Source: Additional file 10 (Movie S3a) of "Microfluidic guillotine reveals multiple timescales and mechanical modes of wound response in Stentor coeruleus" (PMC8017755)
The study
The authors cut living Stentor cells in two with a microfluidic blade, follow how the fragments respond to the wound, and test chemical treatments aimed at the cilia (nickel chloride) or at the myonemes, fibres lying under the cell surface (potassium iodide, KI).

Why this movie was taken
It is the untreated control for a check of the KI treatment; a companion movie shows a KI-treated cell. A single unwounded, untreated cell, not cut by the blade, is poked with a glass needle. Greyscale images without fluorescent markers; the imaging set-up for this movie is not described in the text. One panel. The printed clock runs from 0.000 to 351.076 ms over 96 frames, so about 3.7 ms per frame if evenly spaced. Scale bar 200 µm.

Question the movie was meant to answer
Does an untreated, unwounded cell change shape when poked with a glass needle, and if so how, and how quickly?

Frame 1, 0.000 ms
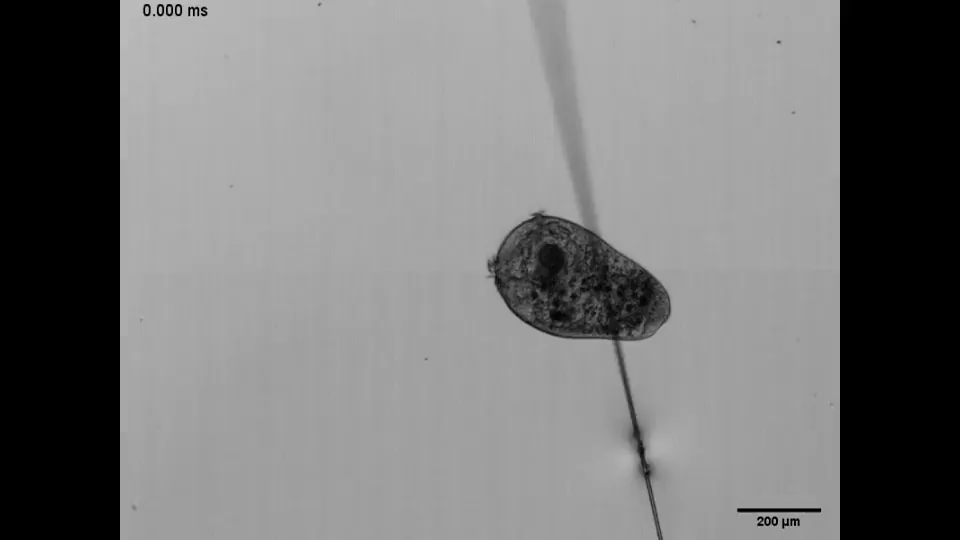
The system is one *Stentor coeruleus*, a giant ciliate whose single cell has a head-to-tail axis. A band of beating membranelles rings its broad oral end and drives feeding and swimming, and the opposite end tapers to a posterior holdfast. From other work, rows of cilia run lengthwise along the cortex, with microtubule bundles beneath them that support extension. Deeper lie the myonemes, contractile fibres of calcium-binding, centrin-like proteins (PMC8511388). A strong enough mechanical stimulus depolarizes the membrane and fires an action potential, and the resulting rise in calcium makes the myonemes shorten within milliseconds. Re-extension is far slower, with time constants of tens of seconds (PMC9663998). The poke tests whether this reflex works in an untreated cell, giving the baseline for judging KI.

The cell is now pear-shaped, about 450 µm long and up to about 275 µm wide, so it is neither stretched into a trumpet nor pulled into a ball, and it has room to shorten. Ciliary tufts at two edges of the broad end are probably the membranellar band in profile. The smooth, unbroken outline suggests an intact cortex. Dark inclusions fill the cytoplasm, and the large round one near the oral end is probably a food vacuole. The needle crosses the posterior half, but one projected view cannot show whether it is already pressing on the cell.

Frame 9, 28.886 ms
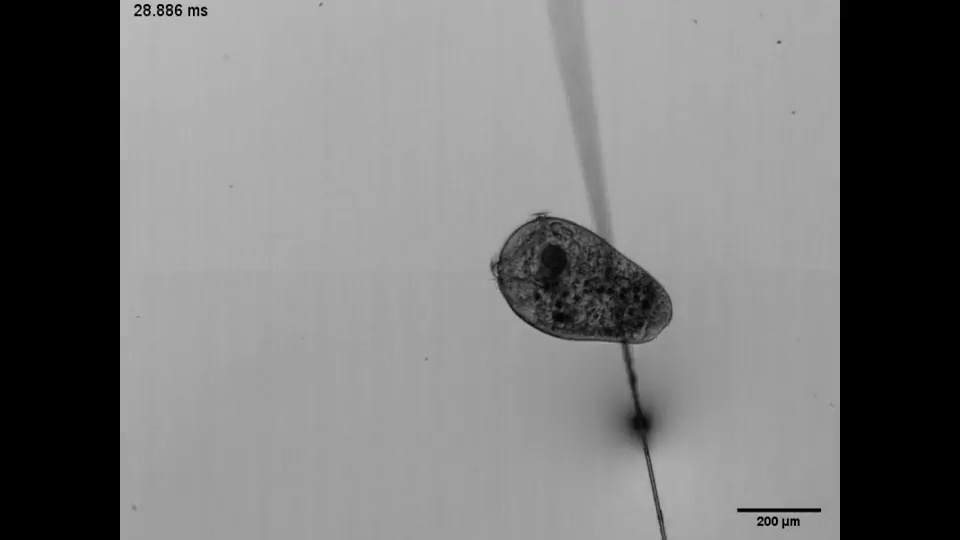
The *Stentor* has not fired its contraction yet. It keeps the same pear shape and smooth outline for 29 ms, and its food vacuole and dark inclusions hold their arrangement. In other work on *Stentor*, a triggered contraction runs with time constants of about 2 and 16 ms (PMC9663998), so one started early in this interval should be obvious by now. The myonemes are therefore probably still relaxed, with cytoplasmic calcium low.

Meanwhile the needle has swept about 20-35 µm toward the posterior end, while the cell as a whole shifted only about 9 µm in roughly the same direction. The needle is therefore not gripping the cell and carrying it along fully. It may be passing above or below it, or brushing the cortex too lightly to bring the membrane to its action potential threshold. Moving water, light contact or ciliary swimming could each explain the small drift. The darkening on the needle beyond the cell is probably optical, as no cytoplasm is seen leaving the intact edge.

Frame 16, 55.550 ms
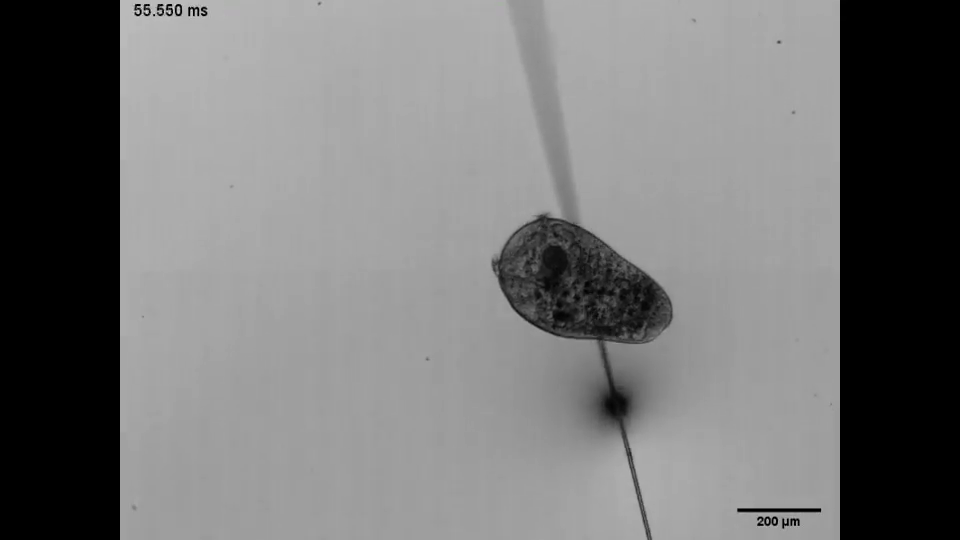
The *Stentor* still has not contracted at 55.6 ms. Its length stays close to 440 µm, the oral and posterior ends hold their positions within a few micrometres, and the food vacuole keeps its place in the cytoplasm. A full myoneme contraction would have pulled these landmarks together, so the contractile fibres are probably still relaxed and no action potential appears to have fired.

The needle has reversed and now sweeps about 60 µm toward the oral end where it leaves the cell's outline, moving fastest in the last few milliseconds. The cell is not carried along, and its inclusions are not dragged with the shaft, which argues against a needle lodged in the cytoplasm. It may be passing above or below the cell, or sliding over the cortex. If there is contact, the receptor depolarization is probably below threshold. The flank beside the needle may be slightly more hollow, but the difference is too small to call an indentation.

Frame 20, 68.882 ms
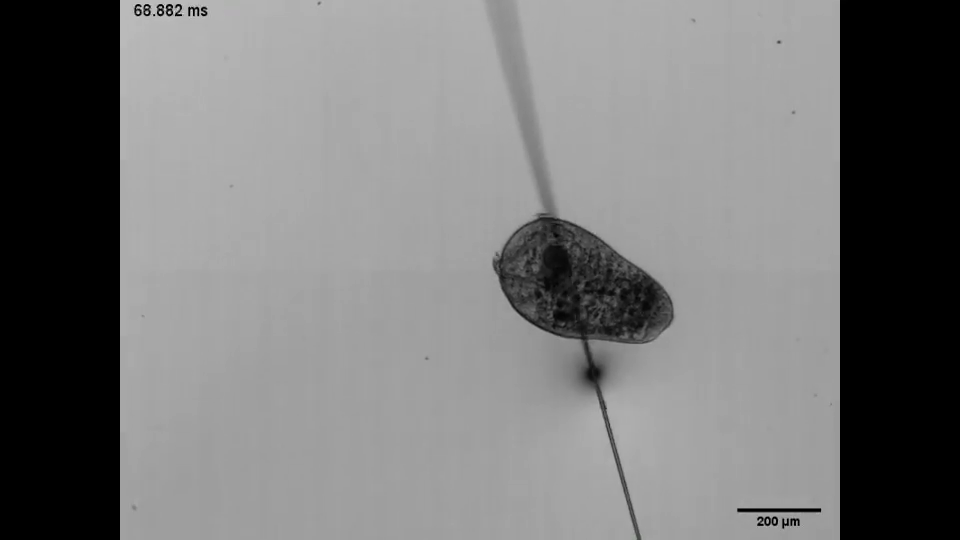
The *Stentor* still holds its relaxed pear shape at 68.9 ms, with no sign that the myonemes have shortened. Both ends stay in place within a few micrometres and the cytoplasmic inclusions keep their arrangement, so calcium has probably not risen enough to drive contraction. The outline also stays smooth, with no clear dent.

The needle has moved a further 40-55 µm toward the oral end, and its shaft now shows faintly just inside the cell's outline and darkens the region around the food vacuole. Because the vacuole and inclusions do not move with it, this is more likely overlap in projection than penetration. The needle may be coming closer to the cell's focal plane, but contact is not established.

The ciliary tuft near the needle has gone from pointed to flattened against the oral edge. Membranelles beat at tens of hertz in other work, so this could be a different phase of the stroke, though bending by the needle or the water it moves is also possible.

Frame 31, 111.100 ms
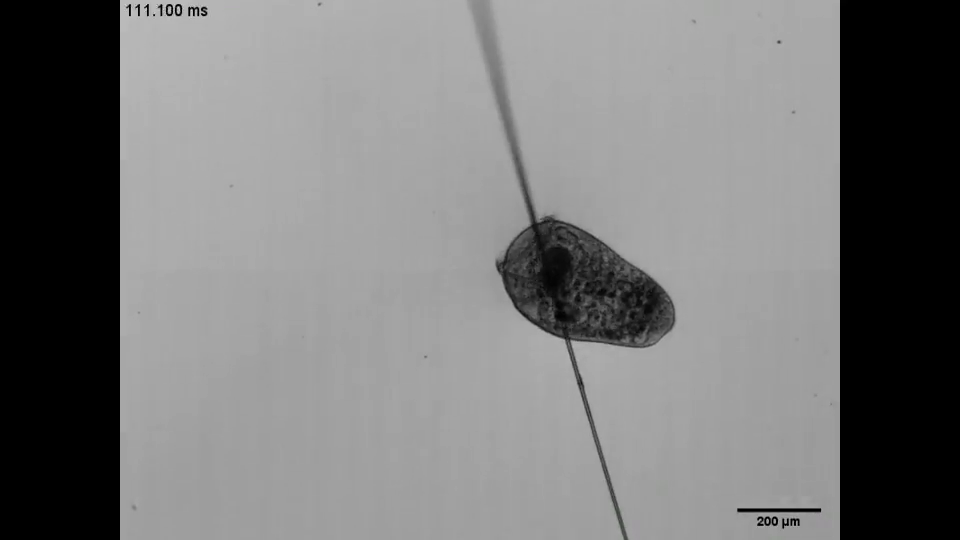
The *Stentor* is still relaxed at 111.1 ms and has not fired its contraction. Its oral and posterior ends stay about as far apart as before and the outline remains smooth and pear-shaped, so the myonemes have probably not received a calcium rise large enough to shorten them.

The needle shifted about 40 µm toward the oral end, mostly by about 89 ms, then nearly stopped, so its shaft now lies across the food vacuole. The vacuole and nearby inclusions were not swept along, which argues against a needle hooking the cytoplasm. The whole cell instead drifted steadily about 10 µm posterior end first, beginning while the needle was still moving the opposite way. Pushed water, a glancing push or the cell's own cilia could explain this, but a drift without shortening is not evidence of a reflex.

The ciliary tuft beside the needle stands up again, so its flattening was temporary and fits either beating or brief bending. The dark halo slid up the shaft and under the cell's outline between about 78 and 84 ms, and the cytoplasm along the shaft then darkened with it. A halo that follows the shaft this way is probably optical, made where the needle meets the water surface, and not leaked cytoplasm.

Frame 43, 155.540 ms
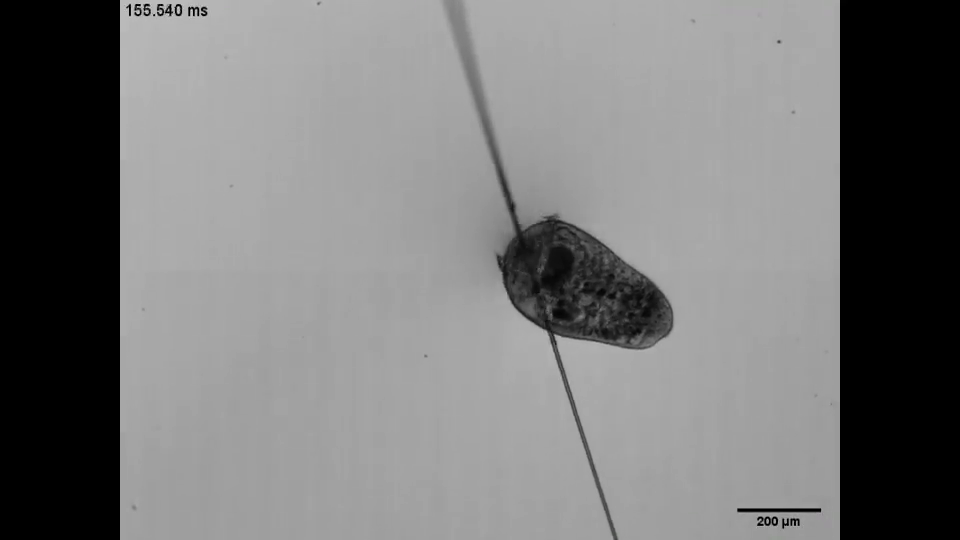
The *Stentor* has still not fired its contraction at 155.5 ms, but the needle may now be beginning to act on its oral end. For most of the interval the needle nearly rests, while the cell drifts another 8 µm or so posterior end first. Only after about 147 ms does the needle sweep another 35-40 µm toward the oral end. The cell then reverses and follows it by roughly 10 µm, so the two are now mechanically coupled, by contact or by dragged water. It keeps its length and smooth pear shape, so the myonemes are probably still relaxed.

With that sweep, the oral cytoplasm darkens and a pale, slanting streak appears beside the food vacuole, which keeps its place within the cell. The streak does not follow the needle's line, so the cortex may be creasing under contact, although light bent by the needle could also produce it. If this is contact, a contraction could still follow a few milliseconds later.

The oral tuft facing the needle has gradually drawn in to a compact cone, which a slow phase of beating or bending by the needle could each explain.

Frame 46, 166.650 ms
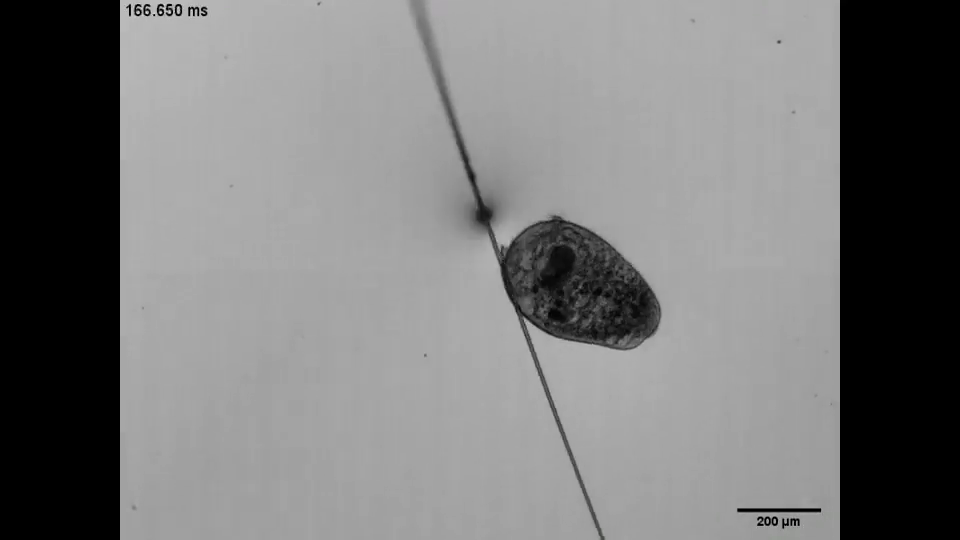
The *Stentor* has probably begun to fire its contraction, with the first clear shortening between 162.2 and 166.7 ms. Until then, the cell kept its length while being carried a further 10 µm or so with the sweeping needle. Then the posterior end moved about 25 µm toward the mouth while the oral edge moved back about 10 µm, shortening the cell by roughly 35 µm, or about 8%, in a single step of 4.4 ms. The hollow flank bulged outward, making the cell plumper. Dragging by the needle would not bring both ends together, so calcium has probably activated the myonemes, although neither calcium nor membrane voltage is visible.

The needle has just slid off the oral region and now lies along the oral edge, with the ciliary tuft caught beside it, so contact there is a plausible trigger. The outline stays unbroken.

The dark oral patch left with the needle and the pale streak disappeared, so last note's possible cortical crease was more likely optical.

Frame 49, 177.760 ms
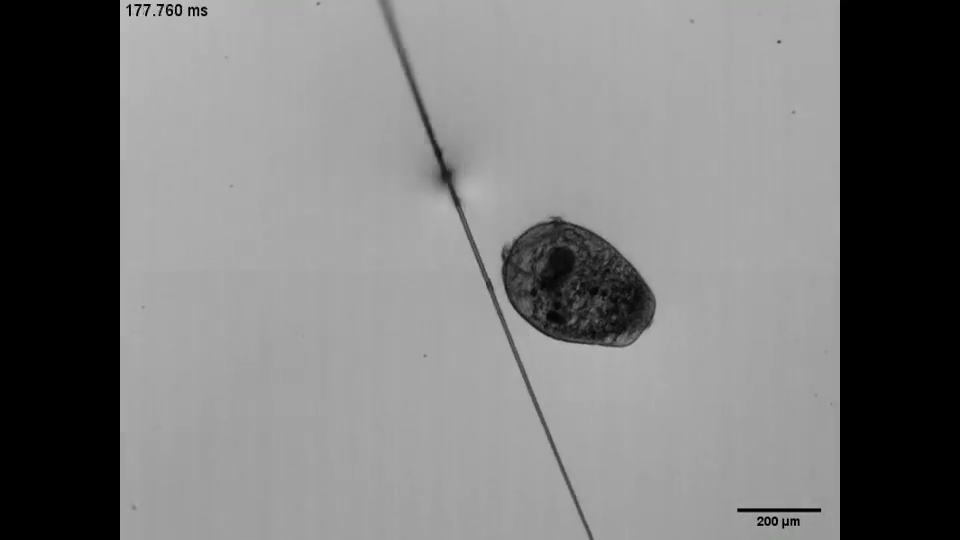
The *Stentor* finishes most of a small, partial contraction and stays short. Its posterior end moves roughly another 20 µm toward the mouth, mostly before about 173 ms, then almost stops. The food vacuole and oral edge hold nearly still in this phase, while the inclusions behind the vacuole crowd together, so the shortening is spread through the body behind it. The cell is now about 12% shorter than when relaxed and about 7% wider, close to what a cell keeping its volume should do. In other work, contraction also has a fast part of about 2 ms and a slower one of about 16 ms (PMC9663998), and this time course fits that.

The needle clears the oral edge by about 173 ms and is roughly 30 µm away by 177.8 ms, yet the cell does not spring back. This favours myoneme shortening over passive squeezing, though a viscous cell might also recover too slowly to show it. Calcium probably remains bound to the myonemes or has only begun to be cleared. This cell began half-contracted, which may have limited its range, or the stimulus may have been weak.

A thin line running inward from the oral tuft, seen before the poke and hidden since by the needle's shadow, is visible again and now slants more. It is probably part of the membranellar band or the edge of the mouth region, reoriented by the contraction. The outline remains intact.

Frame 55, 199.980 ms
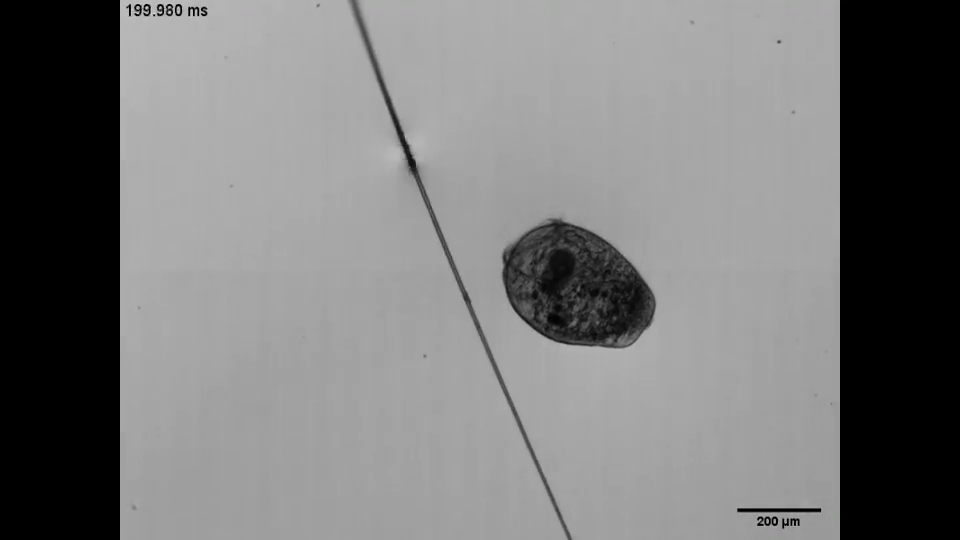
The *Stentor* stays in its shortened shape, with neither further contraction nor measurable re-extension. Its oral edge, posterior end and food vacuole hold their positions to within a few micrometres, while the needle retreats from roughly 30 to 90 µm away. The needle is therefore no longer holding the cell short. A passively squeezed cell should have begun to creep back, so this plateau strengthens the case for active myoneme shortening, although very slow viscous recovery is not excluded.

The myonemes may still hold bound calcium. Equally, they may already be relaxing without the shape showing it, because in other work the cell re-extends over tens of seconds (PMC9663998), probably as cortical microtubule bundles slide. The contraction took about 10 ms, and nothing here suggests a second firing.

The oral tuft that the needle touched lies folded against the rim as a smooth loop and barely moves. Its membranelles may have stopped beating, either from the touch or from the calcium that drove the contraction, whereas the tuft on the far side still changes shape slightly. The cortex looks unbroken.

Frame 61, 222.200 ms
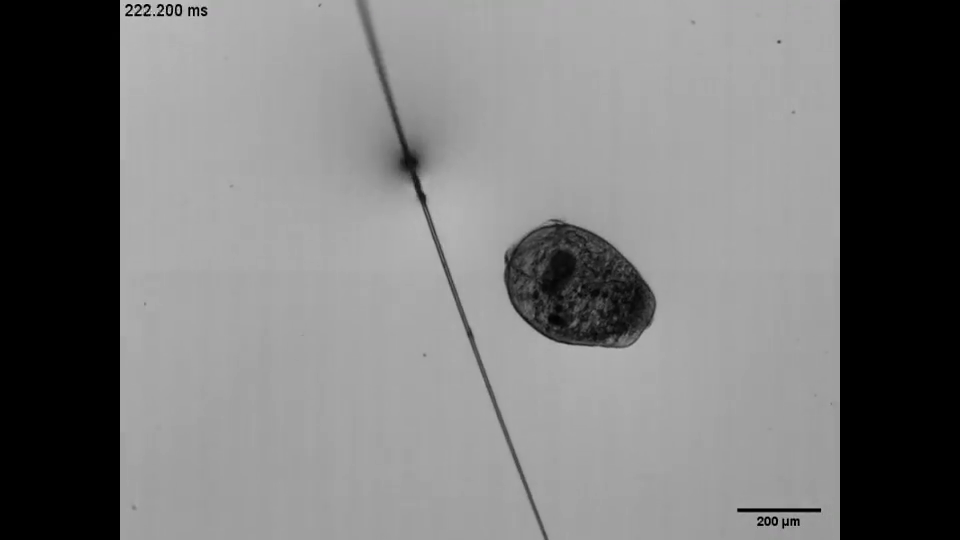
The *Stentor* remains contracted and quiet, about 50 ms after its shortening ended. Its oral edge, posterior end and food vacuole keep their spacing, and the whole cell shifts by no more than a few micrometres. The needle tilts and withdraws further, to roughly 115 µm from the oral edge, so nothing external is holding this shape. That adds some weight to active myoneme shortening over passive squeezing.

The lack of re-extension does not show that calcium is still bound to the myonemes. At the rate reported in other work, with a time constant of about 16 s from contracted to swimming form (PMC9663998), a cell regaining 50 µm would lengthen by less than 0.1 µm here, too little to see. The oral tuft nearest the needle stays folded against the rim without a visible stroke, while the far tuft relaxes into a low arch, so at least some membranelles are probably paused. The outline stays unbroken.

A dark halo grows around the needle well away from the cell, probably light bent where the shaft crosses the water surface. This supports an optical origin for the earlier passing darkening of the oral cytoplasm.

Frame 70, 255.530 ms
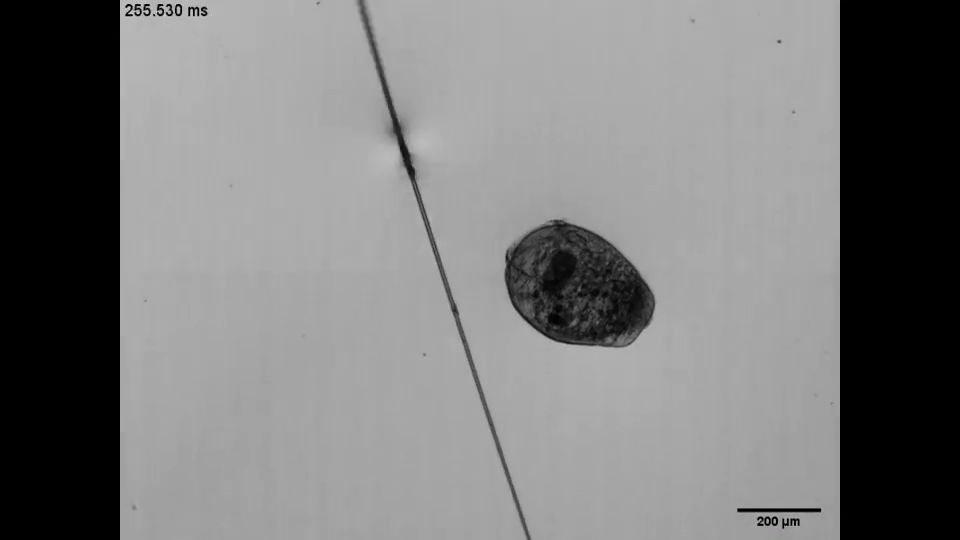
The *Stentor* holds its contracted shape, with no second firing and no measurable re-extension about 80 ms after shortening ended. Its oral edge, posterior end and food vacuole keep their spacing to within a few micrometres, and the line inside the oral edge persists. The oral tuft that the needle touched stays folded flat and as still as the bare cortex beside it. In other work membranelles beat at about 16-21 Hz (PMC7017328), so a full stroke should have shown by now, and these membranelles are probably arrested.

The needle slides mainly along its own length, ending roughly 15-20 µm farther from the cell, without provoking another response. The water it moves here is therefore probably too weak a stimulus to trigger another contraction, although the myonemes could also be refractory or unable to shorten further from this state.

The plateau still cannot show whether the myonemes remain calcium-bound or have begun to relax, because re-extension takes tens of seconds in other work. The outline stays smooth, with no visible wound or cytoplasmic loss. The dark halo around the distant needle strengthens, then fades within about 20 ms, further supporting an optical effect at the water surface rather than released material.

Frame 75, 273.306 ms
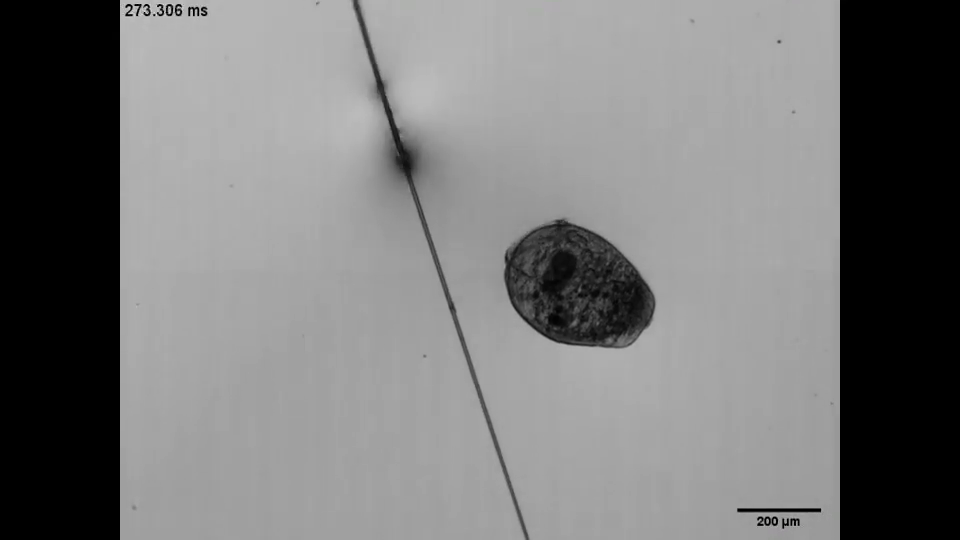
The *Stentor* stays contracted about 100 ms after its shortening ended, with no second firing and no measurable re-extension. Its oral edge, posterior end and food vacuole keep their spacing to within a few micrometres. The cell lost roughly 50 µm in about 10 ms and has regained no more than a few micrometres in ten times as long, so any recovery is at least tens of times slower than the contraction. That asymmetry fits fast, calcium-triggered myoneme shortening followed by slow microtubule-driven extension, as known from other work, although this movie shows neither calcium nor microtubules.

The tuft at the far side of the oral rim changes from flat to slightly pointed, so some membranelles may be moving. The tuft that the needle touched still lies folded and still. The needle drifts less than 10 µm farther away and provokes no response. The halo around it returns and broadens, so its earlier fading was temporary; it still starts at the distant shaft, and the cell's outline remains unbroken, which argues against leaked cytoplasm.

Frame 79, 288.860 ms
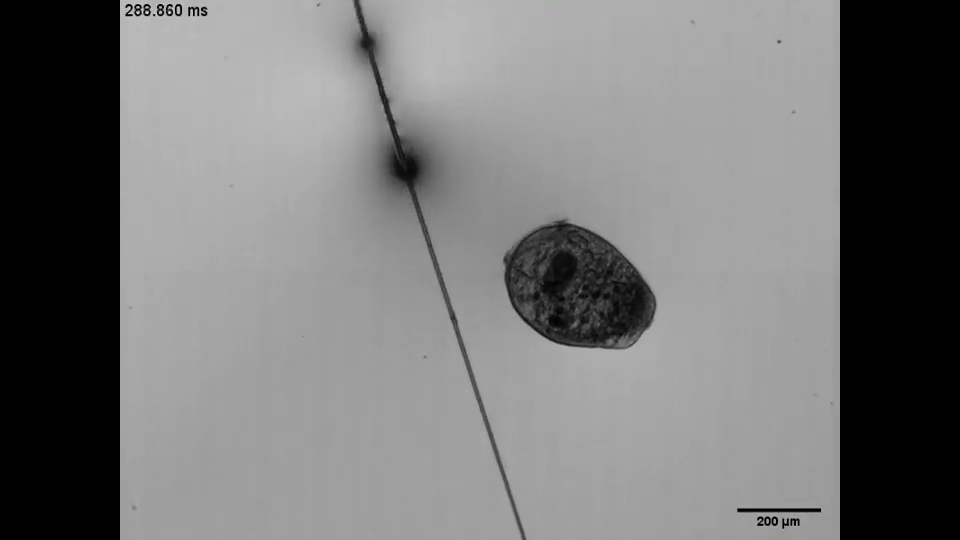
The *Stentor* stays contracted about 115 ms after its shortening ended, with no second firing and no resolvable re-extension. Its oral edge, posterior end and food vacuole keep their spacing to within a few micrometres, and the posterior end's apparent shift of 2-4 µm is too small to call lengthening. This lengthens the plateau without showing whether the myonemes still hold calcium or are already relaxing, since in other work re-extension takes tens of seconds.

The needle slides roughly 25 µm along its own length, mostly after about 280 ms, while edging slightly away from the cell. The lack of response suggests that water moved at this distance does not excite the membrane enough, although a refractory or already shortened cell could look the same. The oral tuft that the needle touched is still folded on the rim, but its outline begins to loosen and thicken, a first sign that its membranelles are stirring after about 100 ms of rest. The cortex still looks unbroken, with no cytoplasm seen escaping.

